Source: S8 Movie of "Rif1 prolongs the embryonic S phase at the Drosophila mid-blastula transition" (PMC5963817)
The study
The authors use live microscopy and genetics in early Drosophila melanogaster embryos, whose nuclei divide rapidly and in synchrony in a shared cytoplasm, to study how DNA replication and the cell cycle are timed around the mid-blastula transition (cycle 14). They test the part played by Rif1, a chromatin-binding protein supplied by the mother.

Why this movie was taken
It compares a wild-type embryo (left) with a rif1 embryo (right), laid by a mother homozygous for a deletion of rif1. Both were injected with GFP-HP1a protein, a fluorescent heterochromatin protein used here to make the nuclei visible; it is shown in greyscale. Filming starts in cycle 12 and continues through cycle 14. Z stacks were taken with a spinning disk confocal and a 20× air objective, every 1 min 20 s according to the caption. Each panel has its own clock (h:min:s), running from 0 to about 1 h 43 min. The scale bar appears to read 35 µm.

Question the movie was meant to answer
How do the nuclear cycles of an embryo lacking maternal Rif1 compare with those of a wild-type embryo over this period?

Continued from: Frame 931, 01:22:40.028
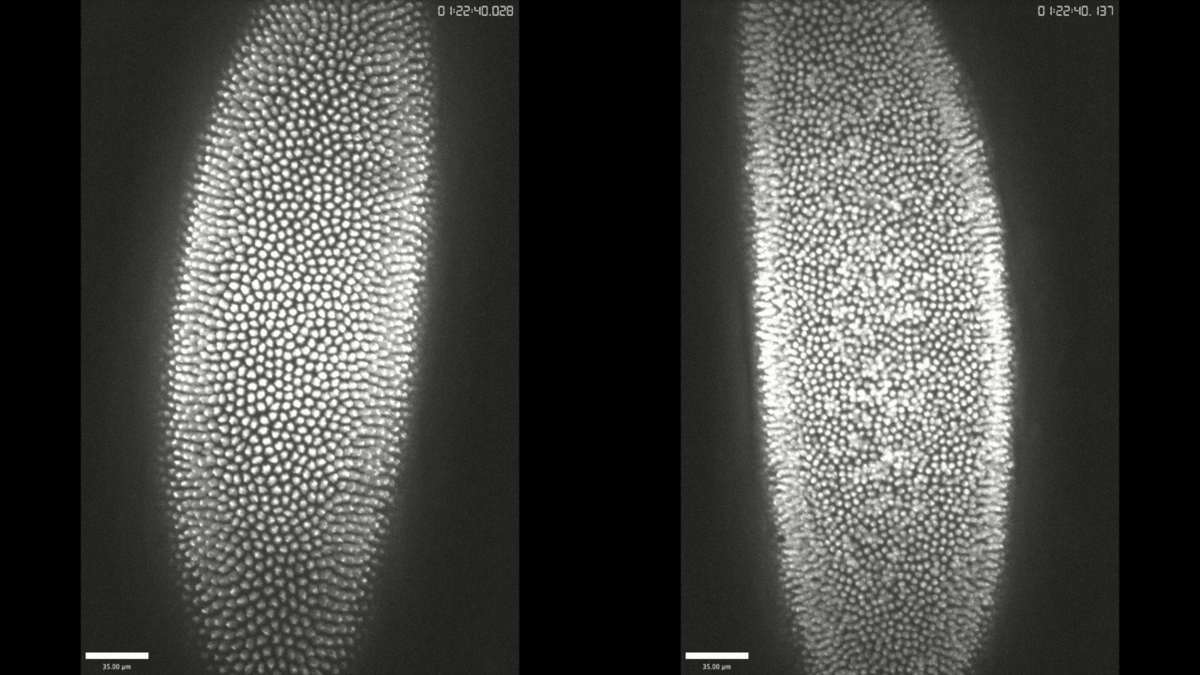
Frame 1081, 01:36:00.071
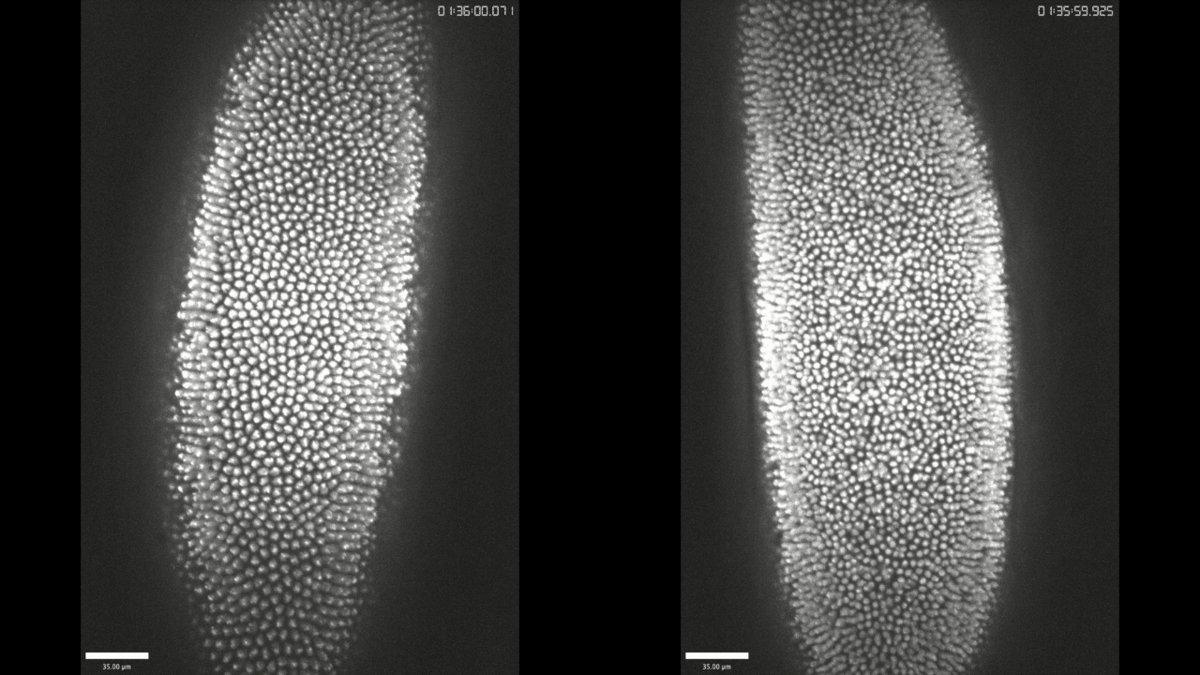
The wild-type embryo appears to turn from cellularisation to tissue movement, still without visible mitosis 14. From about 1:25 its flanks gradually lose their smooth outline: bright nuclei draw inward, dimmer ones remain outside them, and those facing us become slightly smaller-looking and more tightly packed. At roughly 60 to 63 minutes into cycle 14, this fits the start of gastrulation, when cells change shape and nuclei shift in depth. Dim flank nuclei could instead be releasing GFP-HP1a in early mitotic domains, but I see no streaks or daughters, and in other work the first domains appear on the head about 20 minutes after gastrulation starts (PMC12527948).

The rif1 embryo remains in interphase 15. At about 29 to 32 minutes, its nuclei have held their protein longer than in interphase 14, so the premature division is not followed by an equally rapid one. Loss of Cdc25 activity probably restrains Cdk1 without Rif1. Its bright central clusters disperse into more even, separate nuclei, which favours crowding as their cause. The resolved number still stays near 1.7 times that before mitosis 14, so failed separation or loss of some nuclei is not excluded. Its flanks stay smoother, so the premature division may have delayed morphogenesis, though viewing angle could also explain this.

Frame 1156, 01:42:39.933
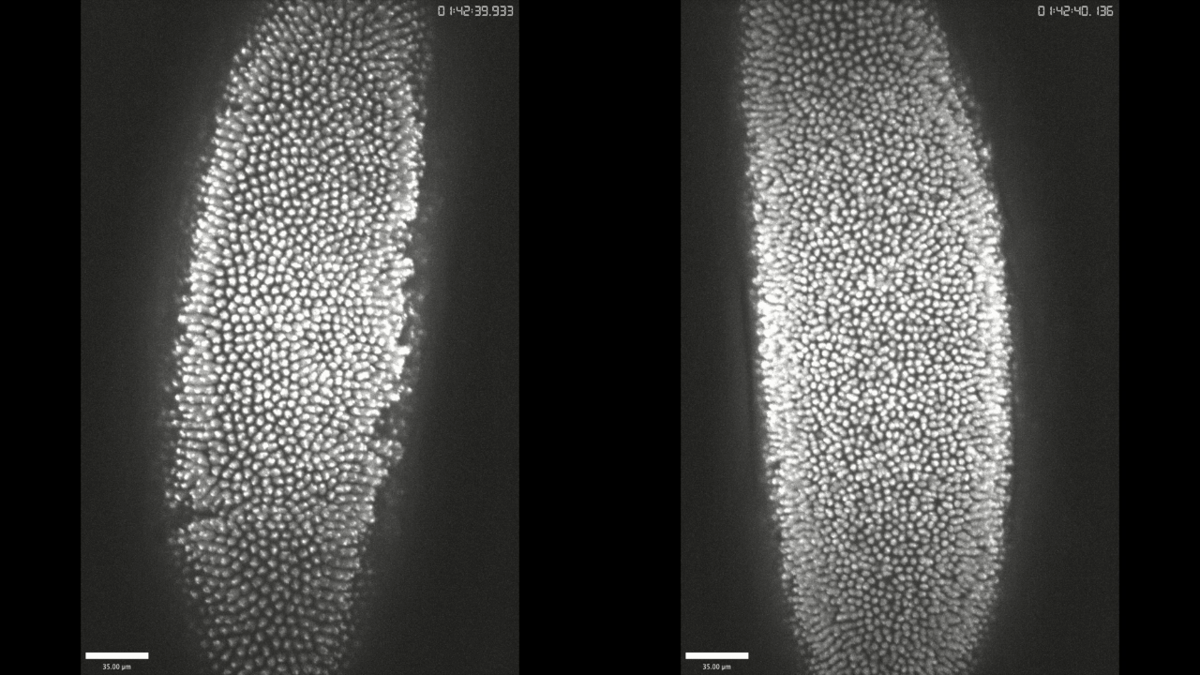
The wild-type embryo is now gastrulating, while the rif1 embryo remains in interphase 15. By about 1:40 a faint transverse line crosses the wild-type surface near one end. By 1:42:40 it is a clear cleft, deepest at one flank, with nuclei packed along both sides. Its position and timing fit the cephalic furrow, which would make that the head end; in other work, this furrow begins as paired lateral indentations, and its initiator cells shorten and fold inward (PMC12527948). The opposite flank becomes notched, with dimmer nuclei beyond it, supporting my earlier tissue-movement reading, though local mitotic domains at that edge are not excluded.

Wild-type cycle 14 has therefore lasted about 67 to 70 minutes without visible mitosis over the central surface, against 30 to 33 from daughters to daughters in rif1. At about 36 to 39 minutes into cycle 15, rif1 nuclei still retain GFP-HP1a. No furrow forms despite this embryo's earlier entry into cycle 14. One flank only begins to roughen near the end that divided first, somewhat as wild-type flanks did earlier, so the premature mitosis may have delayed rather than blocked morphogenesis. Altogether, this pair supports maternal Rif1 prolonging cycles 13 and 14, but not being the sole brake.

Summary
Early fly nuclei share one cytoplasm, so maternal cell-cycle regulators drive them through S phase and mitosis almost together. GFP-HP1a reports nuclear state: it fills interphase nuclei by import and chromatin binding, then disperses at mitosis. Both embryos began in about cycle 12 and released GFP-HP1a within a sample or two of 8:00, with daughters at 12:00 (wild type) and 13:20 (rif1). The rif1 nuclei then entered mitosis 13 first, at 25:20; wild type followed from 28:00 to 30:40. Cycle 14 daughters appeared by 32:00 in rif1 and from 34:40 in wild type. The rif1 embryo started a premature mitosis 14 by 54:40, which spread across its surface and produced daughters between 1:04:00 and 1:06:40. It then stayed in interphase 15. Wild-type nuclei held interphase 14 over the central surface to the end, while a probable cephalic furrow formed from about 1:40. In other work, Rif1 delays satellite replication and its loss shortens S phase 14 (PMC9245680), which would lift a restraint on mitosis; replication was not imaged here.

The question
Without maternal Rif1, cycles 13 and 14 are shorter and mitosis 14 comes early. Cycle 13 lasted about 17 to 19 minutes from daughters to daughters, against 22 to 23 in wild type (25:20 to 34:40). Cycle 14 lasted 30 to 33 minutes, while wild type passed 67 minutes without visible division (54:40 to 1:06:40, and 1:42:40). Interphase 12 looked similar, but its start was not filmed. Cycle 14 was still longer than cycle 13 in rif1, so Rif1 is not the only brake. The movie answers the timing comparison clearly for this pair, but variation between embryos and the replication mechanism only partly or not at all.

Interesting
1. The premature rif1 mitosis 14 began at one end and along a central strip, then took over five minutes to reach the last flank, slower than mitosis 13. Mitotic waves normally slow with each syncytial cycle (PMC3813724); dwindling Cdc25 or regional differences in activators could slow this one further. I am confident of the pattern, not its cause. A Cdk1 biosensor, with altered Cdc25 or Chk1, would test this.

2. The rif1 nuclei held interphase 15 for at least 36 minutes, longer than their cycle 14. A second brake probably acts without Rif1, perhaps Cdc25 loss: in normal embryos the Cdc25 protein Twine disappears within 20 to 30 minutes of interphase 14 (PMC7162543), about when this mitosis 14 began. I am fairly sure of the delay. Measuring Cdc25 and prolonging its supply would test it.

3. At 1:42:40 no furrow was visible in rif1, and only one flank had begun to roughen, although it entered cycle 14 first. Only about 1.7 times as many nuclei were resolved after mitosis 14 as before, and crowding or some failed divisions could explain that. The early mitosis may have disrupted cellularisation or zygotic transcription; viewing angle could also explain the missing furrow. Confidence is low. Membrane imaging of several embryos, with mitosis 14 blocked by reducing Cdc25, would separate these.

